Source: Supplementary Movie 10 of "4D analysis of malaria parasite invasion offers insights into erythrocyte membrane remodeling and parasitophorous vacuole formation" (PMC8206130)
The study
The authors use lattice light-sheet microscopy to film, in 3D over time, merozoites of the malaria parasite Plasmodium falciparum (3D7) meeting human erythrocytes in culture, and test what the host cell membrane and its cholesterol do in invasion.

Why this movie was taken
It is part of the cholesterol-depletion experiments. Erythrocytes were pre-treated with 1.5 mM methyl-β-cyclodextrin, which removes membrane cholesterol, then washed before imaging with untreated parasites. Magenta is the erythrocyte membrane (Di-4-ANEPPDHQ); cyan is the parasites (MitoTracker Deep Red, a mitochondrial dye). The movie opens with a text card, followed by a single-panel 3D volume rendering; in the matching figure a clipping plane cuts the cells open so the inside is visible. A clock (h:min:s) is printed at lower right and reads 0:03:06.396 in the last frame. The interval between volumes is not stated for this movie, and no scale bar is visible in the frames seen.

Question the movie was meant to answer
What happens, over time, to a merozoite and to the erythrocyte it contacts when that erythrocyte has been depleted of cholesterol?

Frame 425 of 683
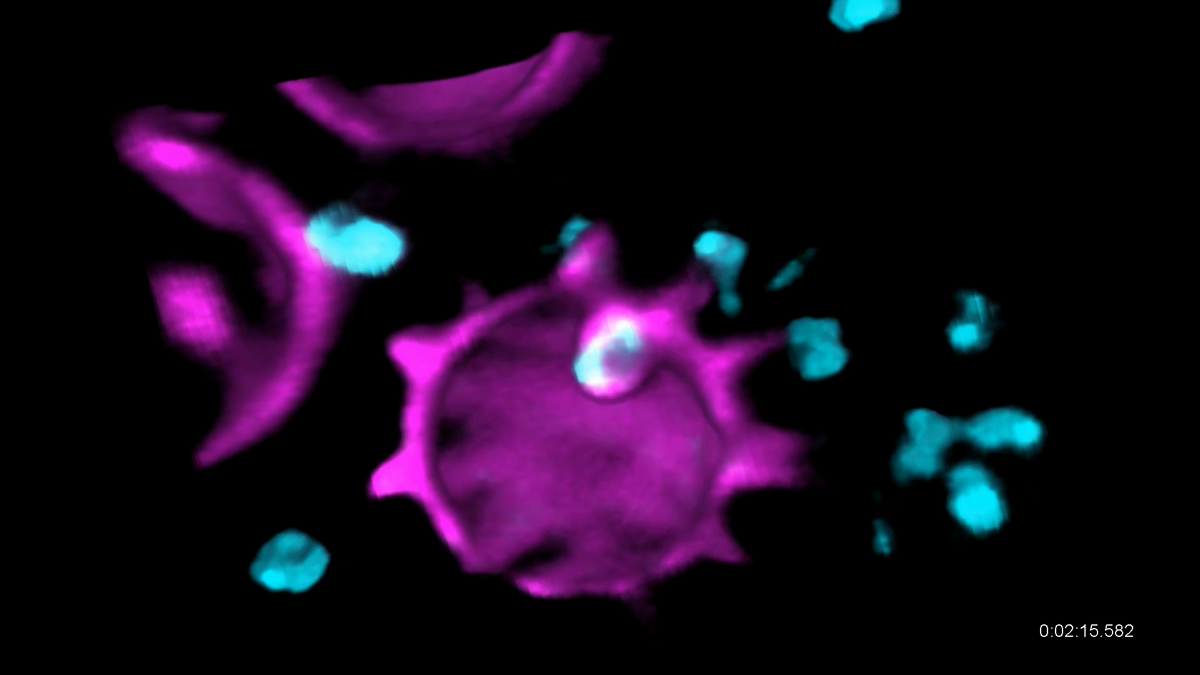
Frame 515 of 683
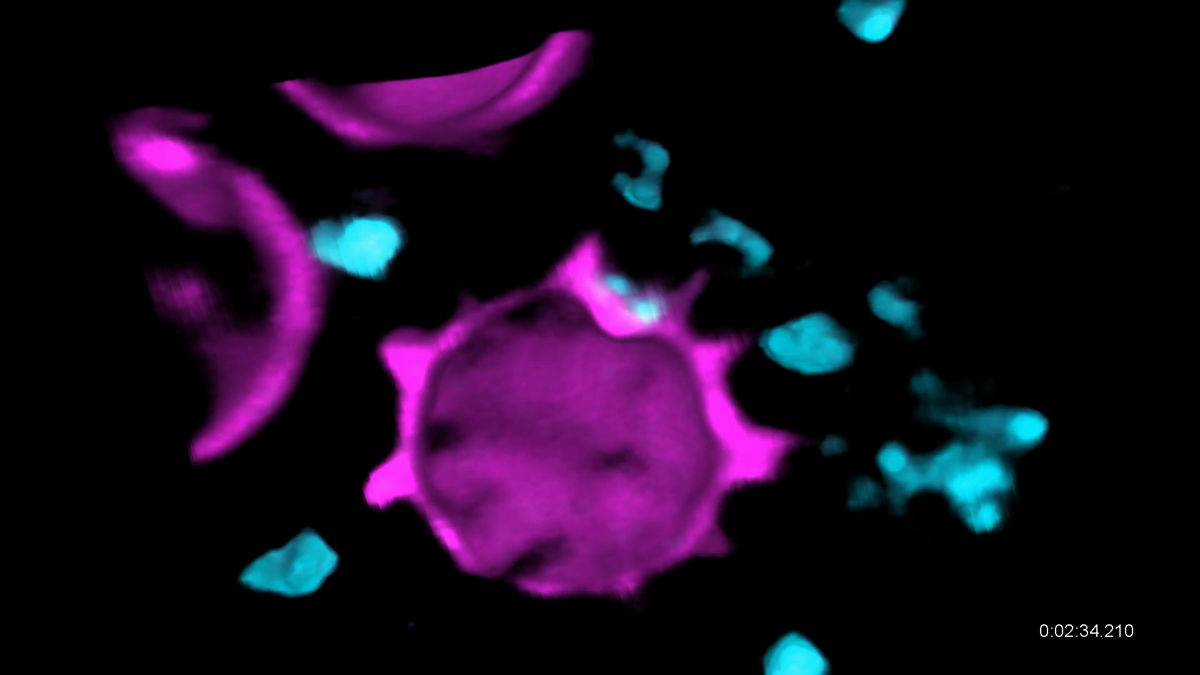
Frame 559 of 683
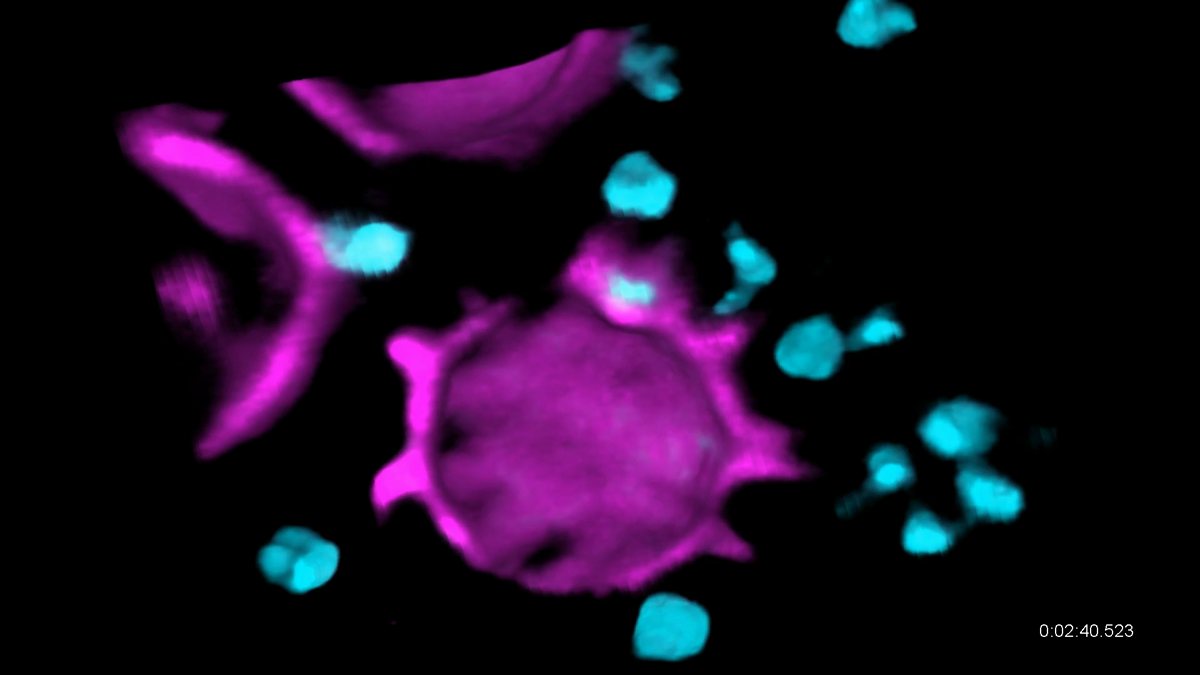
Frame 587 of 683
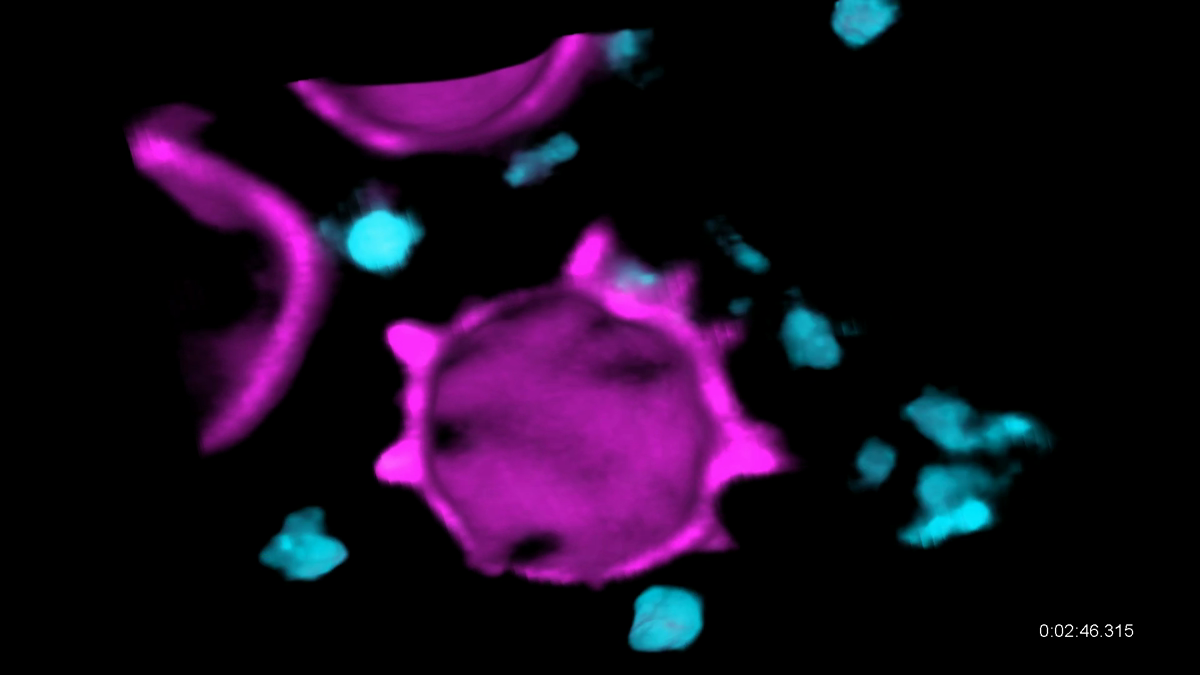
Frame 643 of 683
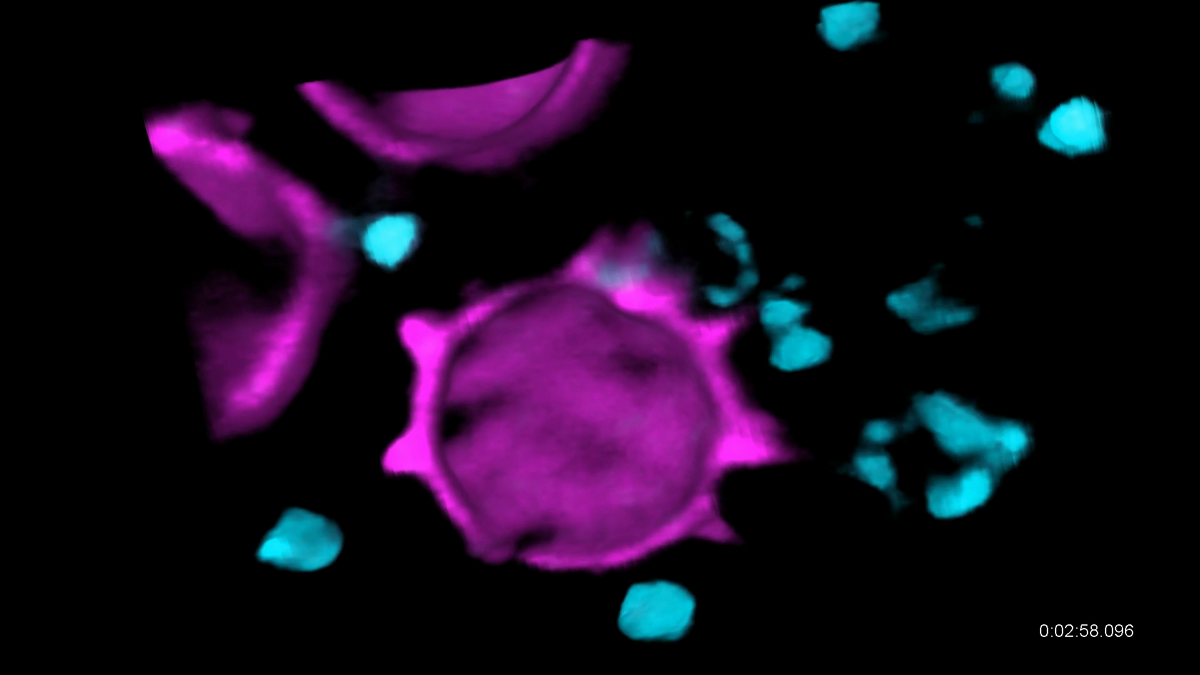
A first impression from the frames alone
Which merozoite was ejected? The body that floats free at 515 may be the ejected one. Frames: a second merozoite sits on the spicule beside the pocket through crenation. At 506 MitoTracker signal stretches between spicule, pocket mouth and the merozoite on the other side. At 515 a whole merozoite-sized U-shaped body is free just outside the cup, hovers there to about 564, then moves toward the smooth upper neighbour by 583-587. The signal left in the cup is smaller. Inference: the notes assume the spicule-tethered merozoite left and the ejected one stayed. The reverse also fits: the ejected parasite was cleanly released, and the cup kept a remnant or the second merozoite. That would change the outcome from retained at the surface to released and possibly still motile.

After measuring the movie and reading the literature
Free parasite is probably not the ejected one
In this one filmed event, a malaria parasite was pushed back out of a cholesterol-depleted red cell, and the loose parasite beside the cell was probably a neighbour that had sat on a nearby spike, while the ejected one stayed in the shallow cup; the two touched in the images, so this is not proven.

The test that would decide this, following each parasite in the unclipped volumes, cannot be run on a rendered movie. All of this concerns 1 event.

A merozoite enters a cholesterol-depleted red cell, the cell crenates, and the merozoite comes back out. A second merozoite is lodged at a spicule beside the pocket. The first reader asked whether the loose parasite seen outside the cup is the ejected one.

The raw events are real. Between consecutive volumes at frames 503 and 509 a merozoite-sized body becomes free, hovers near the spicule tip, and moves to the upper neighbour at 581-599. The two parasites touch in projection beforehand, in 5 volumes by eye and 1-3 by threshold. The cup is dimmer than the free body in 13 of 15 volumes.

The swap is nevertheless the weaker reading. Pocket or cup signal is present in 51 of 51 volumes across the event and moves outward as the pocket shallows, while the spicule band ends as the free body begins just above it. Before the event, pocket-body steps never exceed 25 pixels and spicule-body steps never exceed 56. The conventional assignment needs 30 and 62; the swap needs 130 and 52. So the conventional one is slightly outside the control range and the swap far outside for the pocket body. The dim cup does not show a remnant: at 519 it carries as much signal as the pocket before emergence, and later values fall and recover.

Evidence against my reading remains. Pocket signal drops to about 40% during the contact, when the pocket parasite could already have slid onto the spicule flank. Some spicule-zone signal persists in 5-6 of 15 later volumes. The cup body in the last figure panel looks small. I put the conventional identity at about 78% and the swap at about 13%.

Fig. 5e shows the same event, turned 180 degrees and cut differently. Its arrows stay on the cup body, with the free body visible and unmarked. The authors thus made the conventional assignment, without discussing the bystander in the passages read. Fig. 6 shows only successful invasion.

Retention after ejection is also known: PMC7644091 reports ejection after echinocytosis through the same pore, merozoites typically staying attached, and one event in which tethering to a sister prevented resealing. A similar tether here is possible but untested. Cause, cholesterol's role and motility are not tested by this movie, and three other movies, none cholesterol-depleted, show no ejection.

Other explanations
1. P became F; S or a remnant fills the cup. For: contact at 459 and 487-503, pocket dip, cup dimmer than F in 13 of 15 volumes, S's required step (52 px) within its control range. Against: P would have to move about 130 px in one volume against a control maximum of 25, unless it had already moved during the bridge; cup signal present in every volume and full-sized at 519. About 0.13.
2. P was split or shed material, part leaving with F. For: bridge, dip, small late cup body. Against: dip recovers by 519. About 0.05.
3. F is an unrelated merozoite entering the view while S left it. For: other bodies come and go (549-581). Against: coincidence in time and place. About 0.04; it would also leave P in the cup.
Compatible side possibility: P and S were tethered; overlap in projection would look the same, and no test here separates them.

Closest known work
PMC7644091 (opened) is nearest. P. falciparum 'Type B failures': internalised merozoites are ejected through the same pore after echinocytosis (13/333 control events), 'typically remained attached to the RBC', none reinvaded; its S3 Fig legend lists an event where resealing was prevented by tethering to a sister merozoite. Same: ejection after crenation, retention, possible sister tether. Differs: brightfield video, myosin mutants, no cholesterol depletion.
PMC8865471 (opened): MbetaCD expels trophozoites, a later stage; merozoites stay attached to depleted cells.
PMC4344246 (opened): detachment under cytochalasin D; no ejection match. PMC11441699 and PMC10393984 (opened): no keyword match.
What is left as new: only a possible sister contact during ejection from a cholesterol-depleted cell in 1 event, untested.

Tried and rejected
Printed clock for rates: rejected, it freezes while volumes advance. Cyan sums as proof of whole versus remnant: rejected, they swing several-fold between volumes. My first statement that the cup signal is not smaller than F was wrong as a general claim: it is smaller in 13 of 15 volumes. Five bridged volumes: narrowed to 1-3 by threshold test. F's hovering as proof of a spicule tether: rejected, it does not identify the body. Zone sums mix F with the spicule zone, so component values were preferred. Ten literature searches gave nothing closer than PMC7644091.

